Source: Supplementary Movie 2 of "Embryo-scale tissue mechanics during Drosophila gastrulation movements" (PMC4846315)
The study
The authors film whole living Drosophila embryos with multiview light-sheet microscopy (MuVi-SPIM), and use mutants, laser manipulation and a computational model to ask how different parts of the embryo take part in early gastrulation.

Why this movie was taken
It is part of the basic description of the imaging and tracking method, in an embryo that appears to be unmanipulated wild type (not stated in the caption). Cell outlines are labelled with the membrane marker Gap43::mCherry (grey). The embryo surface is computationally unrolled into a flat cylindrical projection: the anterior-posterior axis runs horizontally and the circumference vertically. In the paper's similar projections the range is 450°, so the dorsal side appears twice; here ventral appears to be near mid-height. The left and right edges are distorted by the projection. Red dots and yellow lines are overlaid by the tracking, probably cell positions and tracks (no key given). Frames are about 20 s apart; the printed clock runs from -10:40 to 17.55 min (probably min:s), with zero set by a staging reference. Scale bar length is not stated for this movie.

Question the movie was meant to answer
How do cells over the whole embryo surface move, if at all, during this period, and does this differ between regions?

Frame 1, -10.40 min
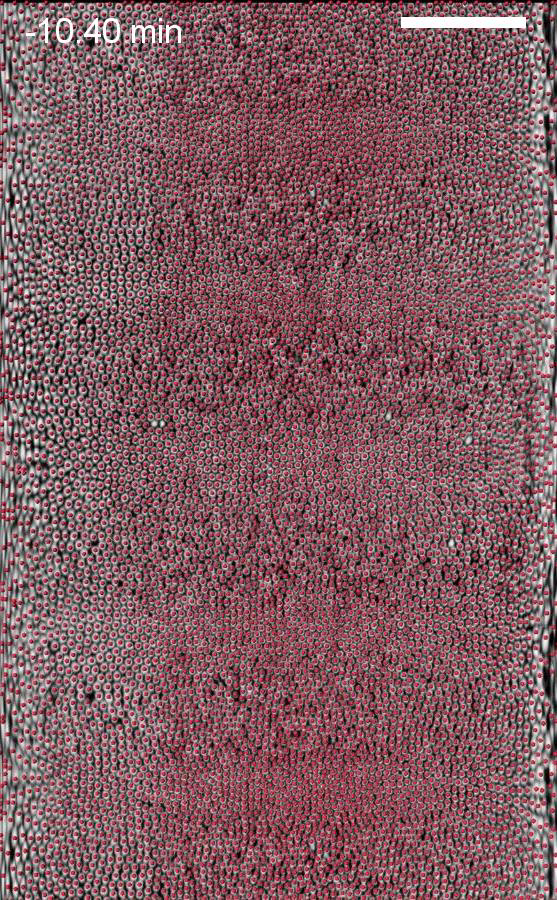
The early Drosophila embryo is a single epithelial sheet of roughly 6,000 cells wrapped around a yolk, all enclosed by a rigid eggshell. It forms when plasma membrane grows inward between the nuclei of a syncytium (cellularization). Dorsoventral and anterior-posterior patterning genes then give regions different mechanical programmes. In other studies, ventral mesoderm cells constrict their apices through actomyosin and fold inward, neighbouring cells stretch toward them, dorsal cells behave differently again, and later the germband extends by cell intercalation while the posterior endoderm invaginates. Because the sheet is continuous and confined, movement in one region must be accommodated elsewhere, so tracking every cell can show which tissues shift, in which direction and when.

At this moment the sheet is still unfolded. Gap43::mCherry is shown with inverted contrast, so membranes look dark, while cell interiors and any space without cells look bright. It outlines small, rounded cells in a close, even packing, each mostly carrying one tracking dot; spacing is about the same dorsally and on the flanks. The ventral region near mid-height shows no furrow and no band of constricted apices, and no cephalic furrow crosses the flank. A companion cross-section of this embryo shows lateral membranes reaching inward by about a sixth of its diameter, which fits late cellularization. The stretched cells at the poles are a projection effect, and movement cannot be judged until later frames.

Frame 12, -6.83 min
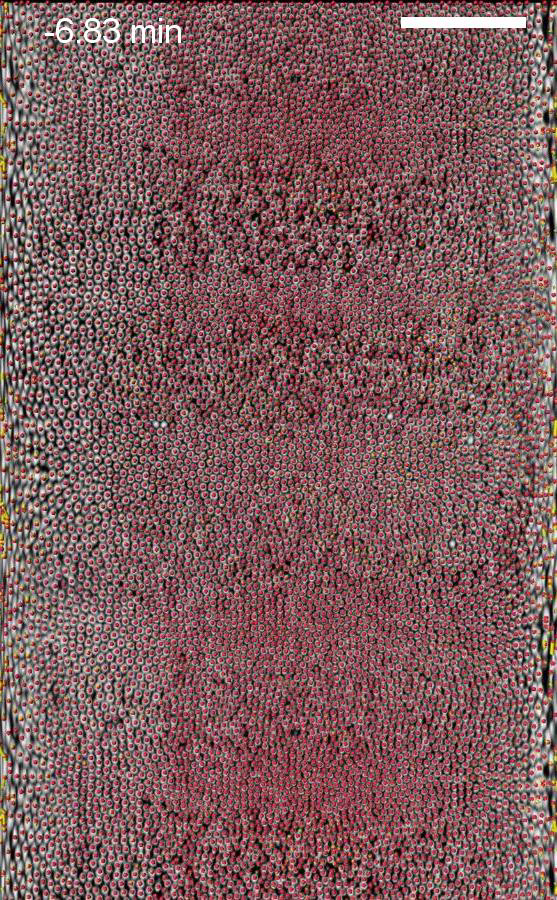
The epithelium holds its place over these three and a half minutes. Cells around the circumference keep their neighbours and positions, with net shifts of at most about a quarter of a cell diameter, so tracks away from the poles remain very short. A brief, widespread flicker leaves no net flow, and the longer tracks at the poles are stretched by the projection. Ventral cells show no constricted band or furrow, so the presumptive mesoderm has not visibly begun to pull on its neighbours.

The sheet is growing inward instead: companion cross-sections of this embryo show the lateral membranes lengthening by roughly a sixth to a fifth, so cellularization continues below this still surface. The main surface change is that patches of strong Gap43::mCherry signal, which look dark here, become more obvious in a band on one flank toward the dorsal side. They could be membrane accumulating at or between the apices there, but uneven sampling depth is as likely, since the opposite flank lacks them and the cells do not move apart.

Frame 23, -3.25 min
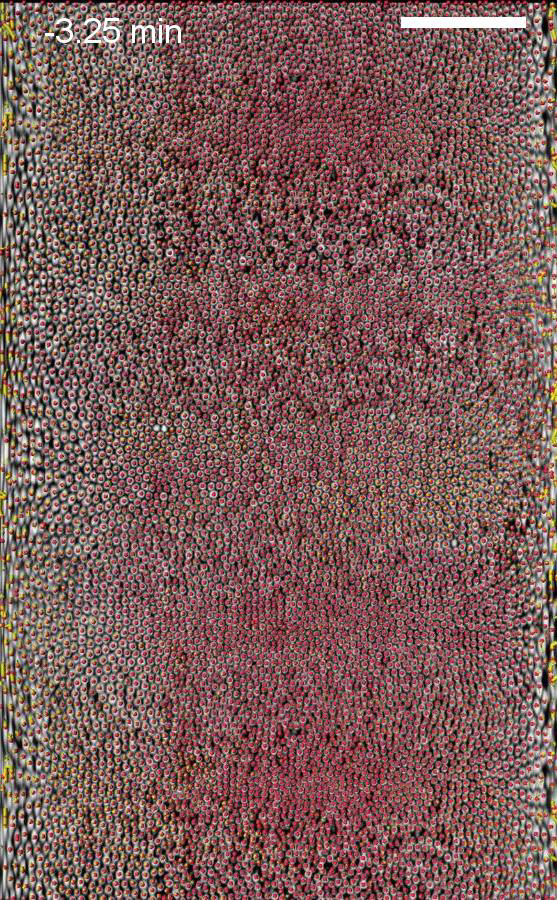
The epithelium is still mechanically quiet on the ventral side, but a first weak drift appears dorsally. Dorsal cells toward the anterior end move backward by about 0.4 cell diameter and those toward the posterior end move forward by about 0.25, while ventral cells near the two ends drift slightly apart. Opposite motion at the two ends argues against a simple shift or tilt of the whole embryo. It fits the flow described before furrow formation in other embryos, with a dorsal sink and a ventral source as dorsal cells narrow (PMC5843464), although it is small enough here to need caution. Ventral cells show no narrowing band or furrow; if the presumptive mesoderm is already assembling apical actomyosin, it is not yet visibly pulling on its neighbours.

The membrane-rich patches extend toward the posterior along the same flank, while the opposite flank stays even. Dorsoventral patterning should affect both flanks alike, so this one-sidedness strengthens the suspicion of uneven sampling depth. Cells there keep their arrangement. In companion cross-sections the lateral membranes lengthen by about another tenth to a fifth, so the sheet is still thickening.

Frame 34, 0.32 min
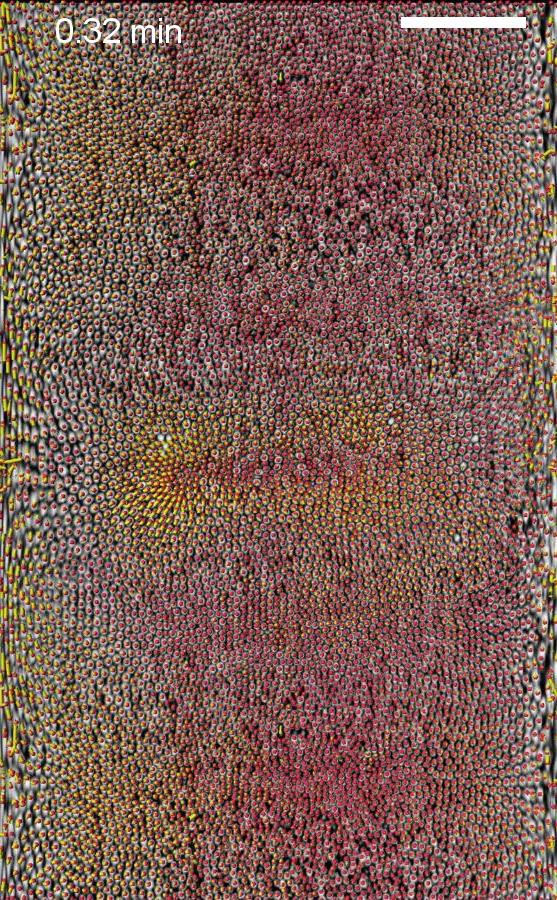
The ventral epithelium has begun to move coherently, the first strong regional flow and probably the onset of mesoderm invagination. Tracks lengthen first in two strips flanking the ventral midline, weakly from about -2 min, then rapidly in the last minute. Cells on the midline move least, as expected where pulls from both sides balance. Recognizable cells on opposite sides, bright because they carry no tracking dot, shift toward the midline, the anterior pair by about one cell diameter, so the flow is convergent.

At the anterior end of this band, tracks radiate around a crowded focus, so cells there are drawn in from ahead as well as from the sides. In other studies, apical actomyosin contracts ventral cells and tows their neighbours; that is the likely cause here, although myosin is not labelled and no open furrow is visible yet.

Lateral cells away from the band scarcely move. The dorsal drift strengthens: anterior dorsal cells move backward by about one cell diameter and posterior dorsal cells forward by about half of one. The two ends approach each other, so this is a shortening of the dorsal sheet rather than a whole-embryo shift.

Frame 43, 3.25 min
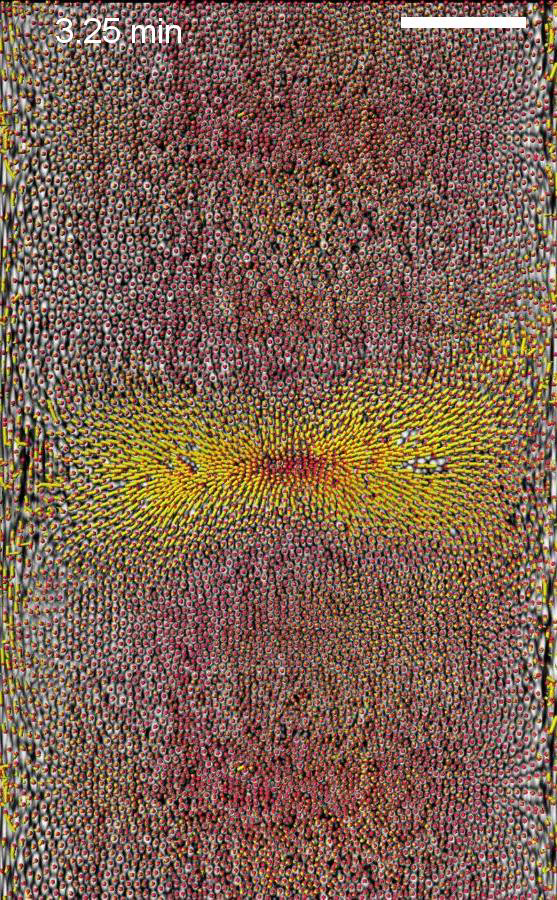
The ventral mesoderm's contraction now draws cells in along the embryo's length as well as from both sides. The nearly motionless midline strip has shrunk to a short, crowded patch near mid-length. Long tracks fan in toward it from both ends, where cells travel about one and a half cell diameters toward mid-length over this interval. The posterior half, which lagged before, has caught up, so the pull now spans most of the ventral surface. The momentary shortening of tracks near 1.95 min is a repeated image, not a pause in the tissue.

The likely cause is a connected apical actomyosin network: mid-length cells are pulled equally from either side and stay put, while cells at the ends are pulled one way. The tightly packed midline dots fit constricting apices, which a companion close-up of the ventral side shows as a band of small cells; no open furrow is resolved.

Flank cells at mid-length scarcely move, so ventrolateral cells between them and the midline are probably stretching. The anterior dorsal drift has slowed but not stopped, while the opposing posterior dorsal drift has nearly ceased. Cells near the posterior pole begin moving on one flank, for reasons not yet clear.

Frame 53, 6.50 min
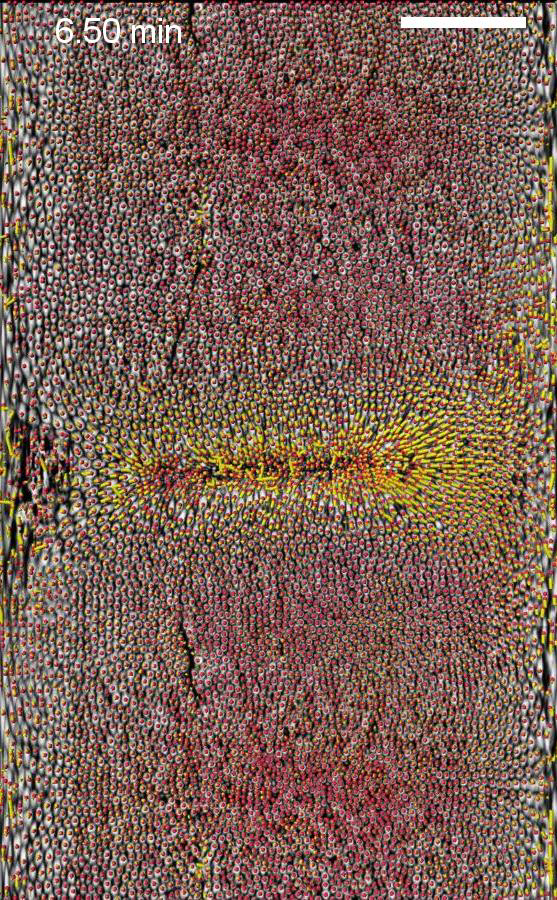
The ventral mesoderm is starting to fold: the band of converging cells has narrowed to a crowded midline strip that looks dark because the membranes of constricted apices are packed together there. Companion cross-sections of this embryo show only a shallow notch at this time, so the ventral furrow is just beginning to indent. Tracks in the strip turn short and erratic, probably because the apices have become too small to follow and start to leave the sampled surface. The lengthwise inflow fades first from the anterior, where a crowded patch becomes almost still, while posterior cells keep streaming toward the furrow. Along the trunk, the remaining motion runs mainly inward from the sides. Ventrolateral cells beside the strip look larger and stretched toward it, supporting the earlier guess that they stretch while mid-flank cells stay nearly still.

Head-trunk boundary cells start a separate fold, the cephalic furrow, visible as a thin slit on one flank from about 5 min and later on the other. Neighbouring cells barely drift, so this is a narrow local infolding, probably driven by the boundary cells themselves rather than by ventral pull. Cells near the posterior pole now move on both flanks.

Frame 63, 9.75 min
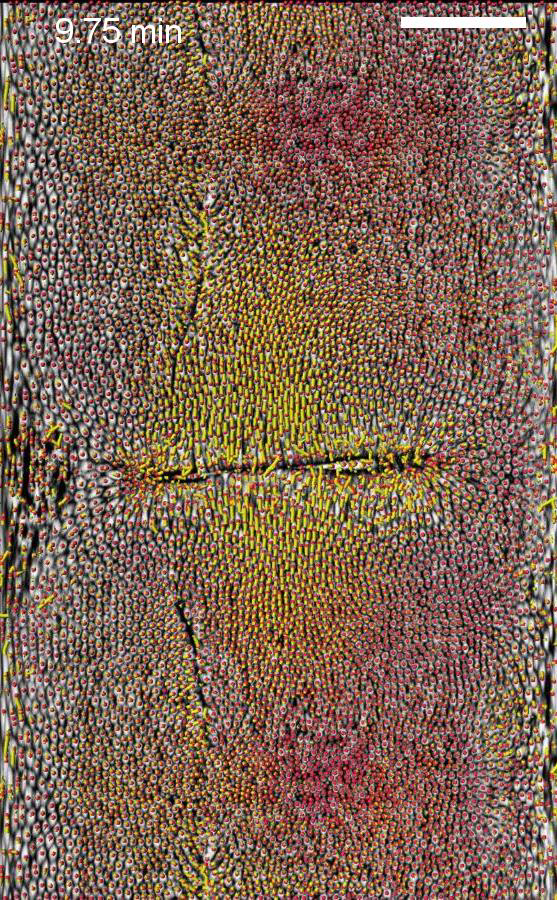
The ventral mesoderm has folded in along the trunk, and the lateral ectoderm is following it ventrally. By the end of this interval the two sides already meet in a seam near mid-length, while an open slit remains toward the posterior end and a shorter one toward the anterior. Furrowing that is most advanced at mid-length and then spreads toward both poles is also reported in other embryos (PMC9187723). Lengthwise inflow from the posterior dies away by about 9 min. Ventrally directed motion instead spreads up both flanks, accelerating in the last minute, so the mid-flank cells that were nearly still now move too.

Flank cells keep their order and travel in parallel, as a coherent sheet, and cells beside the furrow stay stretched toward it. This fits ectoderm replacing the surface area lost by the mesoderm, probably by being pulled, though active lateral contribution cannot be excluded. The dorsal patch hardly moves, so cells between it and the flanks must be taking up strain.

The flow is strongest just behind the cephalic furrow and weak in front of it; the fold may decouple head from trunk. Both cephalic slits lengthen dorsally, with neighbouring cells now drawn toward them. Posterior flanks lag.

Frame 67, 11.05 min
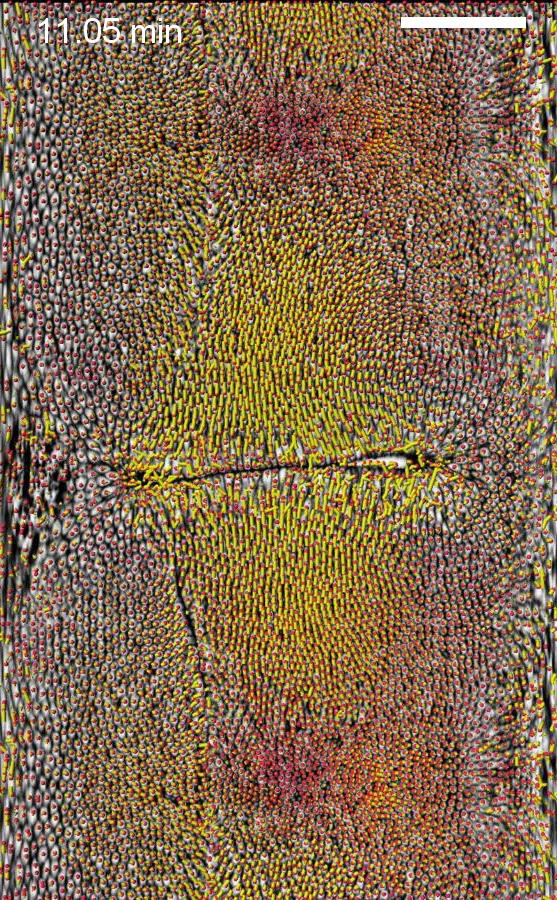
The lateral ectoderm now flows ventrally as one broad sheet, and the mesoderm's opening is closing behind it. Parallel tracks lengthen on both flanks, where cells move at about 0.6 to 0.7 cell diameter per minute. The front of motion advances steadily both dorsally and posteriorly, while the most posterior flank cells still lag. Cells keep their neighbours, so strain is probably being passed progressively through the sheet rather than each region starting independently.

Along the anterior and middle trunk, the furrow narrows to a thin seam as ectodermal cells from the two sides meet. Its posterior end stays open as a cavity free of Gap43 signal, so internalization finishes unevenly along the axis. Cells bordering the furrow remain enlarged and stretched toward it.

The nearly still dorsal patch shrinks from its posterior side as cells behind it begin to move forward, at about 0.3 cell diameter per minute. This anterior direction fits the first effect of posterior endoderm movement or germband extension. One cephalic slit closes into a seam, with head cells drawn obliquely toward it, while the other lengthens ventrally; both probably reflect deeper folding.

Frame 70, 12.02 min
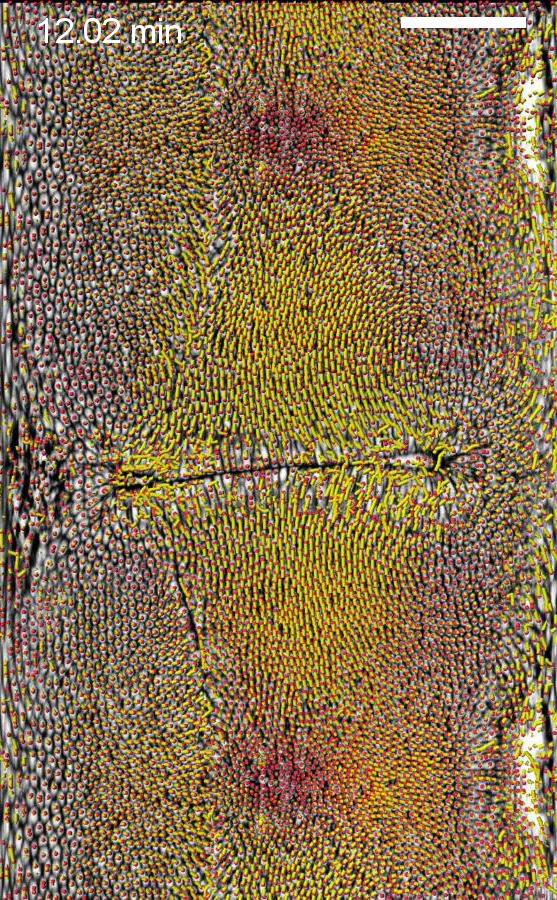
Posterior endoderm movement is probably now adding a lengthwise component to the flow. A cavity free of Gap43 signal, which looks very bright here, opens at the posterior pole on the dorsal side and widens anteriorly. The sheet there has probably dropped below the sampled surface, as expected when the posterior midgut primordium tilts and sinks in; oblique sampling near the pole could exaggerate it. In other embryos posterior endoderm invagination precedes germband extension by about 1.5 to 3.5 min (PMC4636290). Dorsal cells ahead of the cavity move anteriorly faster, at about 0.4 cell diameter per minute, and the nearly still dorsal patch shrinks further.

On each posterior flank, tracks curve around a slow centre: dorsal cells head anteriorly, flank cells ventrally and cells beside the furrow obliquely toward the posterior. This resembles the paired circulations known from germband extension (PMC5843464); individual intercalations are not resolved.

Lateral ectoderm still flows ventrally and the motion spreads dorsally. The anterior and middle seam is sealed, but the furrow's posterior end stays open and begins to shift posteriorly, so mesoderm internalization is still incomplete there, and bordering cells remain stretched.

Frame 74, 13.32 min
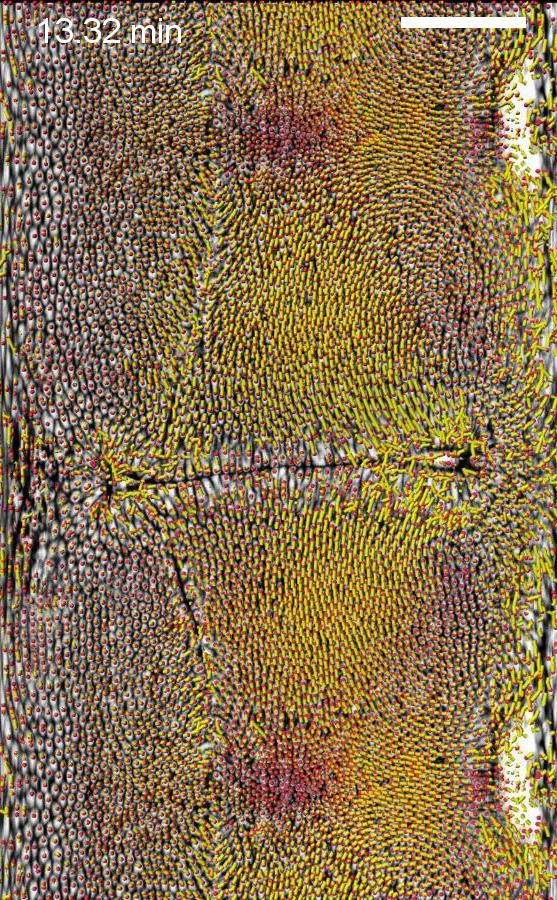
Germband extension now appears to be starting: ventral flow from mesoderm internalization is turning into lengthwise flow. The opening at the furrow's posterior end moves posteriorly by about three cell diameters, and the anterior end shifts slightly toward the head, so the ventral seam lengthens. Ectodermal cells beside its posterior half stream obliquely backward, while those along the sealed anterior half slow down. The posterior opening remains a cavity, with cells stretched toward it from both sides.

The paired circulations are clearer, with tracks bending around a slow centre on each posterior flank. The cavity at the posterior pole widens and its front edge advances about two cell diameters over the dorsal side, so the probable posterior midgut primordium keeps sinking in. Cells at its front lip show as long parallel stripes along the axis, as expected where the sheet bends inward and is cut lengthwise, or where cells are stretched. Dorsal cells ahead stream forward and meet the slow patch, where tissue shortens along the axis by about 3% per minute while widening around the circumference at a similar or faster rate.

Midgut movement and ectodermal intercalation could both drive this turn; without resolved neighbour exchanges, I cannot separate them. Head cells stay slower than the trunk, consistent with the cephalic furrow acting as a mechanical boundary.

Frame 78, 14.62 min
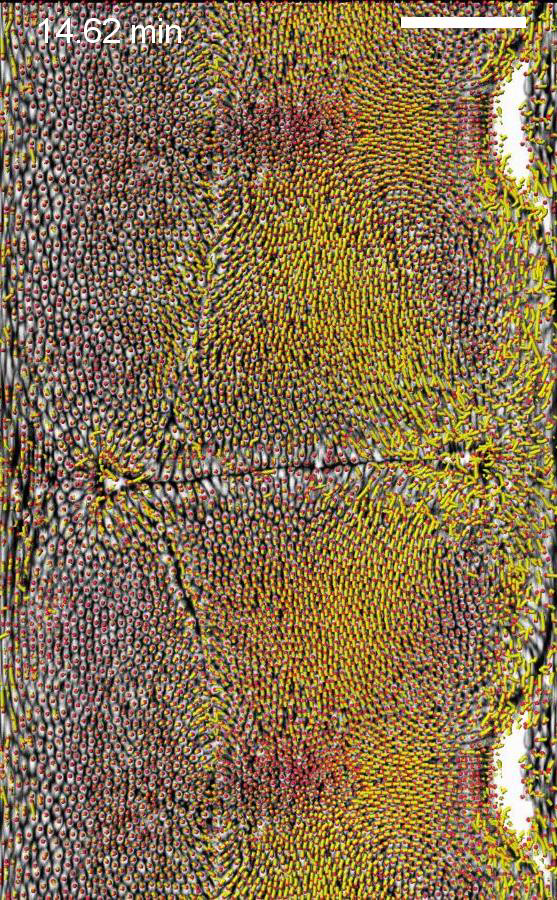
The trunk is handing over from mesoderm-driven convergence to axis extension. Ventral flow weakens behind the cephalic furrow and beside the sealed anterior seam, but persists in the posterior half, where ectodermal cells turn obliquely backward as they near the midline. The posterior opening moves about two cell diameters further back and stays open, with cells arranged radially around it, so the seam is still lengthening. A second small opening, triangular and free of Gap43 signal, appears at the seam's anterior end.

The slow centres of the paired circulations shift dorsally by a few cell diameters, while dorsal cells keep streaming forward and set the posterior side of the slow patch in motion. The front of the posterior cavity advances by about one cell diameter, its rear edge draws away from the pole, and its area still grows. Rounded cells, probably pole cells, lie behind it in a companion view of this embryo, so the primordium is probably carrying them forward as it tilts, though projection near the pole distorts this.

The early fading of anterior flow suggests that mesoderm pull is spent there, leaving midgut movement and probable intercalation to drive the posterior. Lateral head cells are slow, while those close to the cephalic furrow still creep toward it.

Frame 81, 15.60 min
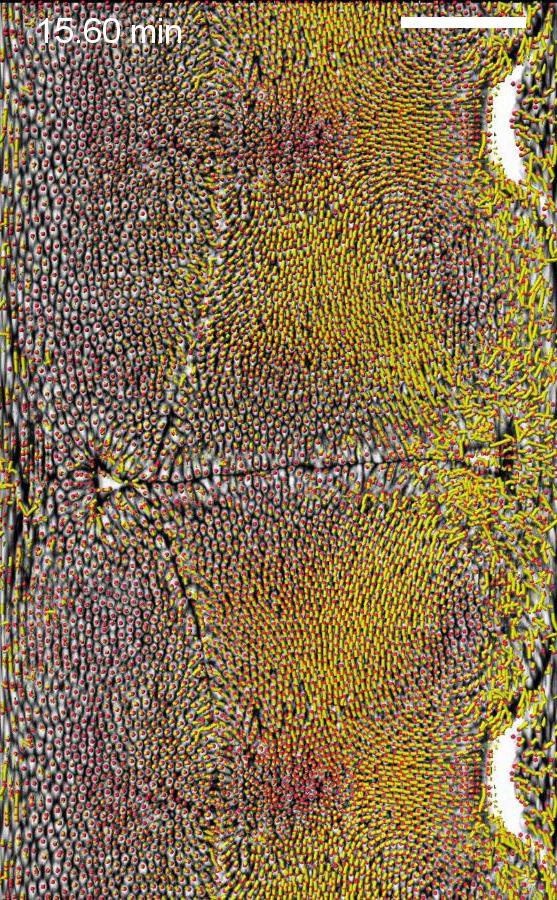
Germband extension is becoming the dominant movement, and mesoderm-driven convergence keeps fading from front to back. Ectodermal cells beside the anterior and middle seam now move ventrally at well under half their peak speed, and this quieter zone spreads posteriorly and up the flanks. The posterior flanks still stream ventrally and then turn backward near the midline. There, the opening retreats by about another three cell diameters, which lengthens the seam, although cells bordering its posterior part remain stretched.

The slow centre of each paired circulation persists, with dorsal cells streaming toward the head around it. The slow dorsal patch lies where this forward stream meets tissue creeping backward from the head-trunk boundary. It keeps shortening along the axis and widening around the circumference, so it probably takes up the push by changing shape. The front of the posterior cavity advances by about one cell diameter while its rear edge draws forward faster, so its area begins to shrink. Infolding of the midgut primordium with pole cells following into the pocket would fit, but the projection prevents a firm reading.

The small opening at the seam's anterior end enlarges about threefold, while inflow around it is weak. Most head cells stay slow, and one cephalic slit becomes more continuous along the flank.

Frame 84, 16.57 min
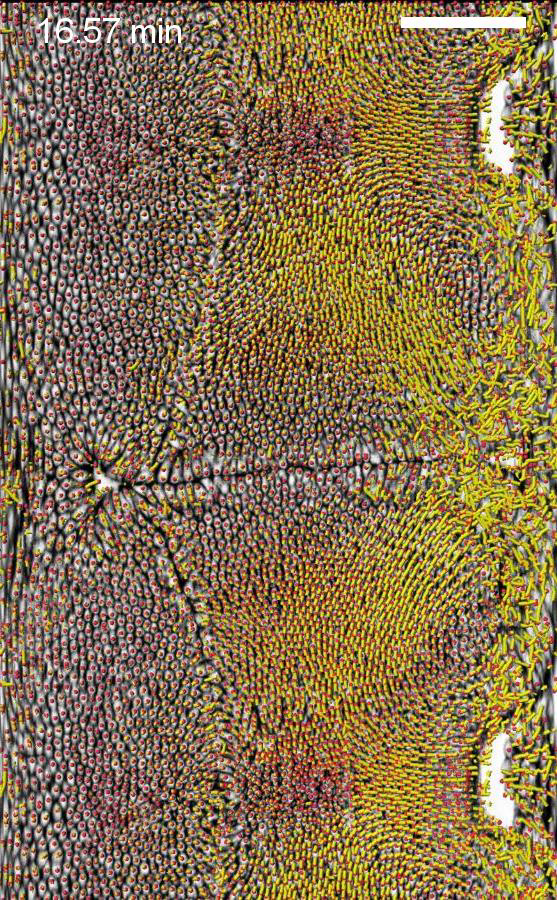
Axis extension keeps running in the posterior trunk at about the same pace, while the anterior ventral ectoderm slows further without quite stopping. The quieter zone beside the sealed seam widens up both flanks, but posterior flank cells still stream ventrally and turn backward near the midline. The posterior opening is carried about another three cell diameters toward the pole, so the seam lengthens again. In a companion view of this embryo, cells near mid-length have regained compact shapes, while those beside the posterior seam remain stretched. The slow centres of the paired circulations shift only slightly, dorsally or posteriorly, as cells pass around them.

The front of the posterior cavity advances by about a cell diameter, its rear advances further, and its area falls by about a third. Cells behind it now carry lengthwise tracks, which supports pole tissue following the midgut primordium onto the dorsal side. Infolding remains likely, but no inward movement is resolved. The slow dorsal patch keeps shortening lengthwise and widening around the circumference, so shape change there probably absorbs the push. Lateral head cells remain slow, and the opening at the seam's anterior end enlarges again; its position fits the start of anterior midgut infolding.

